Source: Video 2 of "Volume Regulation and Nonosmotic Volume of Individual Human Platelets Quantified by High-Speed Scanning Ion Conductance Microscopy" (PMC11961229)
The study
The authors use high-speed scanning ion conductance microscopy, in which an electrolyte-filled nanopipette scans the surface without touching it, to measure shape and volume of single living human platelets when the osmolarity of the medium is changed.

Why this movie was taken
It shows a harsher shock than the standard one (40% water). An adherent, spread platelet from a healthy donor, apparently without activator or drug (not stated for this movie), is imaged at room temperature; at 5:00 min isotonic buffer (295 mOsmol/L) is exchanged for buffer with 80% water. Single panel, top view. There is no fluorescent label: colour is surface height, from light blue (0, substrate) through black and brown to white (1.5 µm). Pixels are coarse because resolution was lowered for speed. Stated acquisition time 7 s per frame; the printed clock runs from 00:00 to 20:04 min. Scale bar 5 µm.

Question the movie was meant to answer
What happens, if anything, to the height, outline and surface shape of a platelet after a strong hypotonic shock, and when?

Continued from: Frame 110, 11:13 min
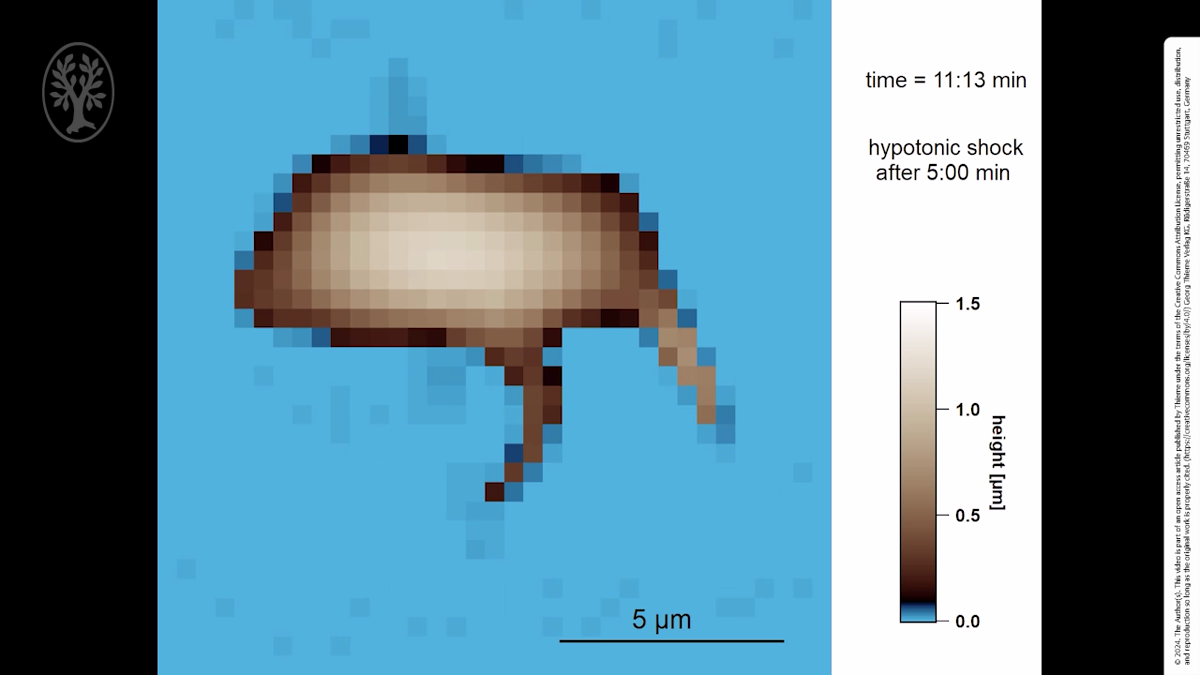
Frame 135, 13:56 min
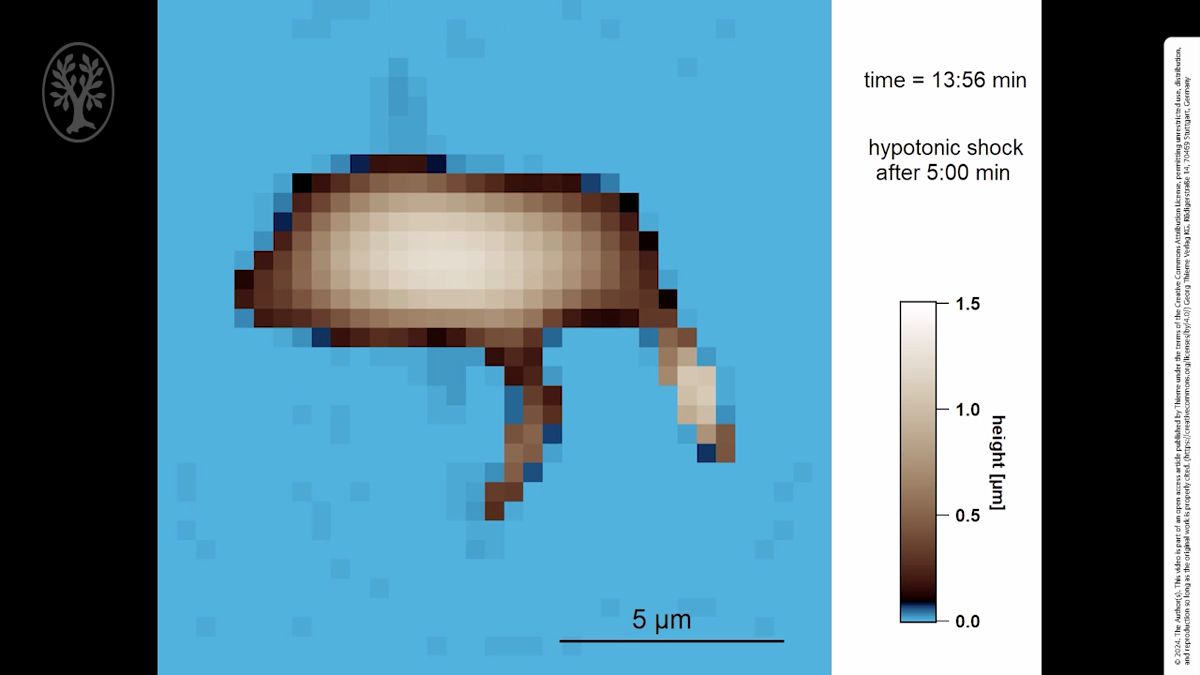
The platelet is passing content from its body into its filopodia while its total volume holds near 22.5 µm³. The body loses about 1.1 µm³ (roughly 5%) and the two filopodia together gain a little more than that. So net water loss across the membrane has stopped, and the change is mostly redistribution inside the cell.

The outer part of the corner filopodium rises steadily from about 0.6-0.7 to 1.1 µm by 13:01, then levels off, forming a knob nearly as high as the body beyond a lower neck of about 0.4-0.6 µm. The knob broadens to about 0.8 µm, which favours inflation by fluid, perhaps where membrane has separated from the actin core. In cells expressing aquaporin-9, a local puff of water raised bleb-like swellings on filopodia (PMC3616121). Lifting off the substrate may still contribute, because the space beneath would be counted as volume.

The long filopodium rises more modestly along its outer half, from about 0.3 to 0.4-0.5 µm, and its raised end advances by about 0.4 µm along the earlier low trace, while its root narrows and sinks slightly. Over the body, the summit creeps up to just over 1.2 µm while the margin opposite the web sinks further, so it narrows as it loses content. No rupture is visible.

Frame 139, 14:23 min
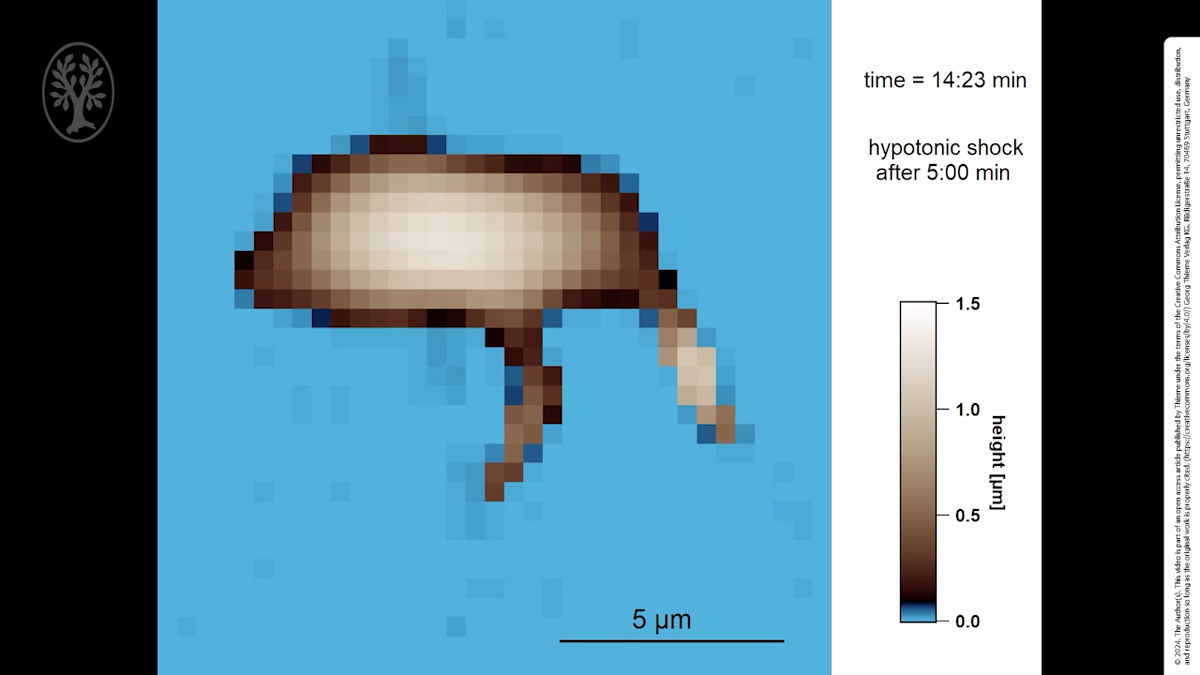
The platelet is holding a swollen plateau. Over these 27 s its summit stays at about 1.2 µm, with at most a marginal rise, so water entry and loss are close to balanced more than nine minutes after the shock, though at a volume clearly above the isotonic baseline. Regulatory volume decrease has probably run out of readily exportable ions or lost its drive as membrane tension eased; impermeant solutes and the surrounding cortex could then set the remaining volume.

The body, both filopodia and the faint traces beside the cell all shift together by about one pixel, which is stage drift rather than migration or retraction. The corner filopodium keeps its knob at about 1.05-1.1 µm beyond the lower neck, and the long one stays near 0.4-0.5 µm along its outer half. Their inflation has therefore paused too, and the persistent neck suggests that fluid in the knob does not readily drain back into the body. The surface remains intact at this resolution.

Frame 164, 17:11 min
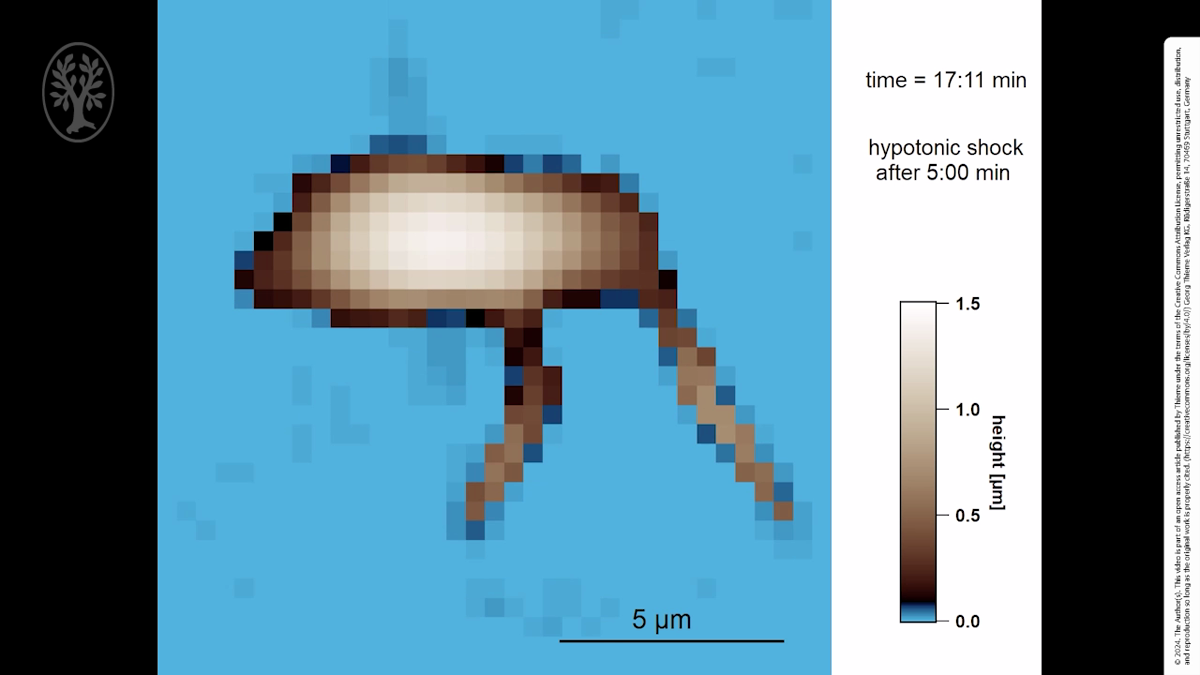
The corner filopodium is redistributing its contents outward: its knob sinks steadily from about 1.1 to 0.7-0.75 µm and narrows, while the raised process lengthens by about 2 µm, mostly by 16:43, into a fairly even stalk. Its volume stays roughly constant at about 2 µm³, so the knob's fluid is probably spreading along a membrane tube instead of draining back to the body. New actin may extend the tube as well, and a lifted filopodium settling toward the substrate could also look lower and longer. The long filopodium extends more modestly, by about 0.5 µm along its earlier trace, and fills slightly.

The body meanwhile rises at its summit from about 1.2-1.3 to 1.4 µm while thin margin on several sides sinks below 0.1 µm. The total volume stays near 22.6 µm³ and the body's share near 19.5-20 µm³, apart from one slightly lower image at 16:14. The platelet is therefore rounding up at constant volume, with no measurable renewed swelling; cortical tension or weakening edge adhesion could draw the margin in and push the centre up. The surface shows no rupture.

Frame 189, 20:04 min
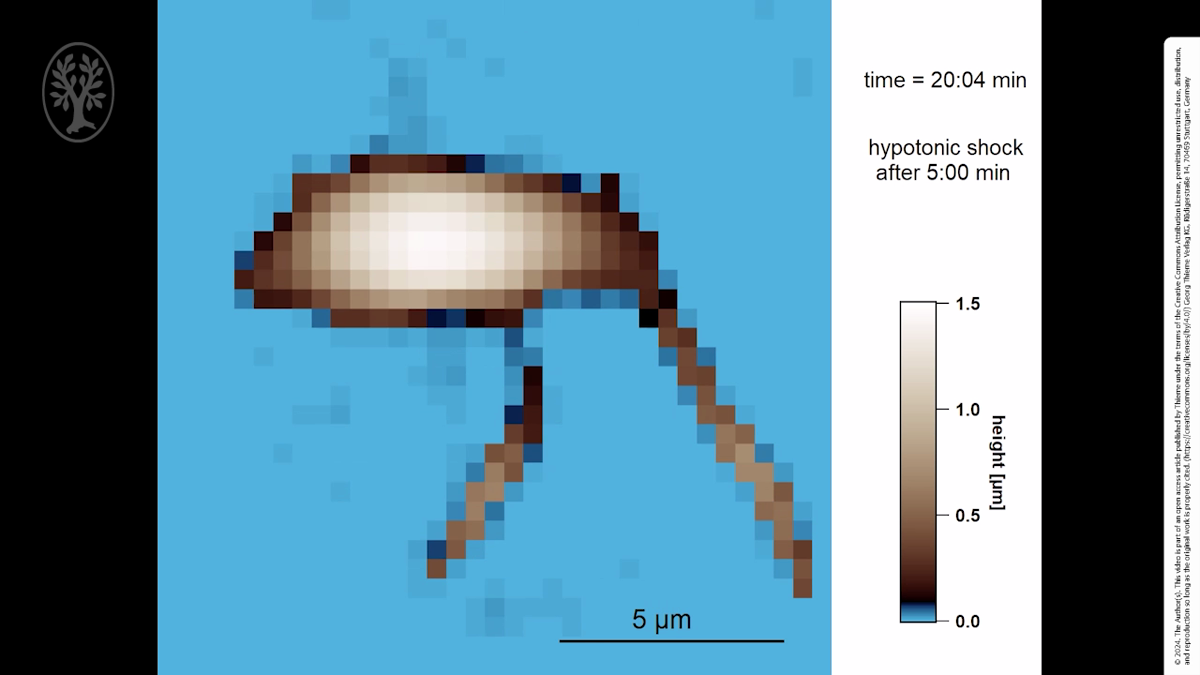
The platelet is drawing its contents into a taller, narrower dome rather than recovering its flat shape. The summit creeps from 1.40 to about 1.44 µm, reached by 18:09. The end bearing the corner filopodium and the margin between the filopodia sink by about 0.2 µm, while the opposite end rises by about 0.1 µm, so cytoplasm is shifting away from the filopodia. The total volume under the surface does not grow: it stays near 22.5-23 µm³ and ends at about 22. That rules against renewed swelling as the cause of the doming and favours cortical contraction, weakening edge adhesion or both. A tiny projection left on the shoulder from 19:06 may be a remaining attachment point as the margin retreats around it.

The long filopodium's root, once a web 0.2 µm high, thins progressively to below 0.1 µm by 19:35, while its outer part stays near 0.5-0.6 µm. Both filopodia extend their raised parts by about 1.5 µm or slightly more, with little change in their volume, and the corner one's highest region shifts outward. Content already in them is probably spreading distally, with actin growth possible.

Fifteen minutes after the shock the platelet shows no visible rupture and remains at about 2.4 times its isotonic volume. Its height is again near the top of the scale, but the water lost during the early recovery has not been regained.

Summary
A spread platelet keeps its volume by balancing water and ion fluxes, while actin and adhesions hold it flat. In isotonic buffer (00:00-04:35) this one stayed about 0.2-0.4 µm high, with a steady volume near 9 µm³ under its surface. By 05:01 water entry had raised the volume by two-thirds within an almost unchanged outline. Swelling became lopsided: one end domed to nearly 1.4 µm by 05:27 and 1.5 µm by 05:52, while the half beside the filopodial web stayed low. Volume peaked at 29 µm³ or more, about three times baseline, then fell to 21.4 µm³ by 08:02, consistent with regulatory volume decrease. Recovery stopped there, incomplete: volume stayed at about 22-23 µm³, some 2.4 times baseline, to the end. Later changes were mainly redistribution. The filopodia filled to about 3 µm³, the corner one forming a 1.1 µm knob by 13:01 that then spread along the lengthening process. The body narrowed into a dome 1.44 µm high by 20:04, without net swelling.

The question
The movie answers this clearly for shape, timing and volume in one platelet, but not for cause. Height rises by 05:01, peaks at about 05:52-06:18, falls to about 1.1 µm by 08:02, then climbs to 1.44 µm by 20:04. Volume follows the first rise and fall but not the second rise. The outline hardly changes early; later the body narrows and both filopodia become taller and longer. The surface changes from a flat sheet to a lopsided dome (05:27), then a smoother one (08:29), without visible rupture. The printed images are 24-29 s apart, so onset lies between those of 04:35 and 05:01, and the first swollen image probably mixes time with place. The peak exceeds the 1.5 µm scale, so its volume is a minimum. There is no unshocked control, but a second platelet given the same shock also peaks near three times its volume and plateaus at about 2.2 times, whereas one given 40% water returns to baseline about 6 min after its shock.

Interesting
First, swelling is uneven: at 05:27 one half domes while its neighbour stays near 0.5 µm, and it fills only by about 08:02. Local cortical or organelle restraint may fail late. The second platelet also keeps a low part at first. The asymmetry is clear, its cause a guess; actin and membrane labels, or mild latrunculin treatment, could test it.

Second, the filopodia fill far from the body. Between 11:13 and 13:56 they gain about as much volume as the body loses, and later the corner one lengthens by several micrometres at nearly constant volume while the long one's root thins to below 0.1 µm. Fluid is probably moving along membrane tubes, but actin growth or lifting off the substrate could contribute. I am moderately confident of distal filling; membrane, cytosol and actin dyes with side-view imaging could test it.

Third, the body domes again as its footprint narrows, without gaining volume. That argues for rounding up, by myosin-driven contraction, weakening adhesion or both, and against renewed water entry. Whether the shock activates it is unknown; calcium imaging, blebbistatin and an unshocked time control would separate these.

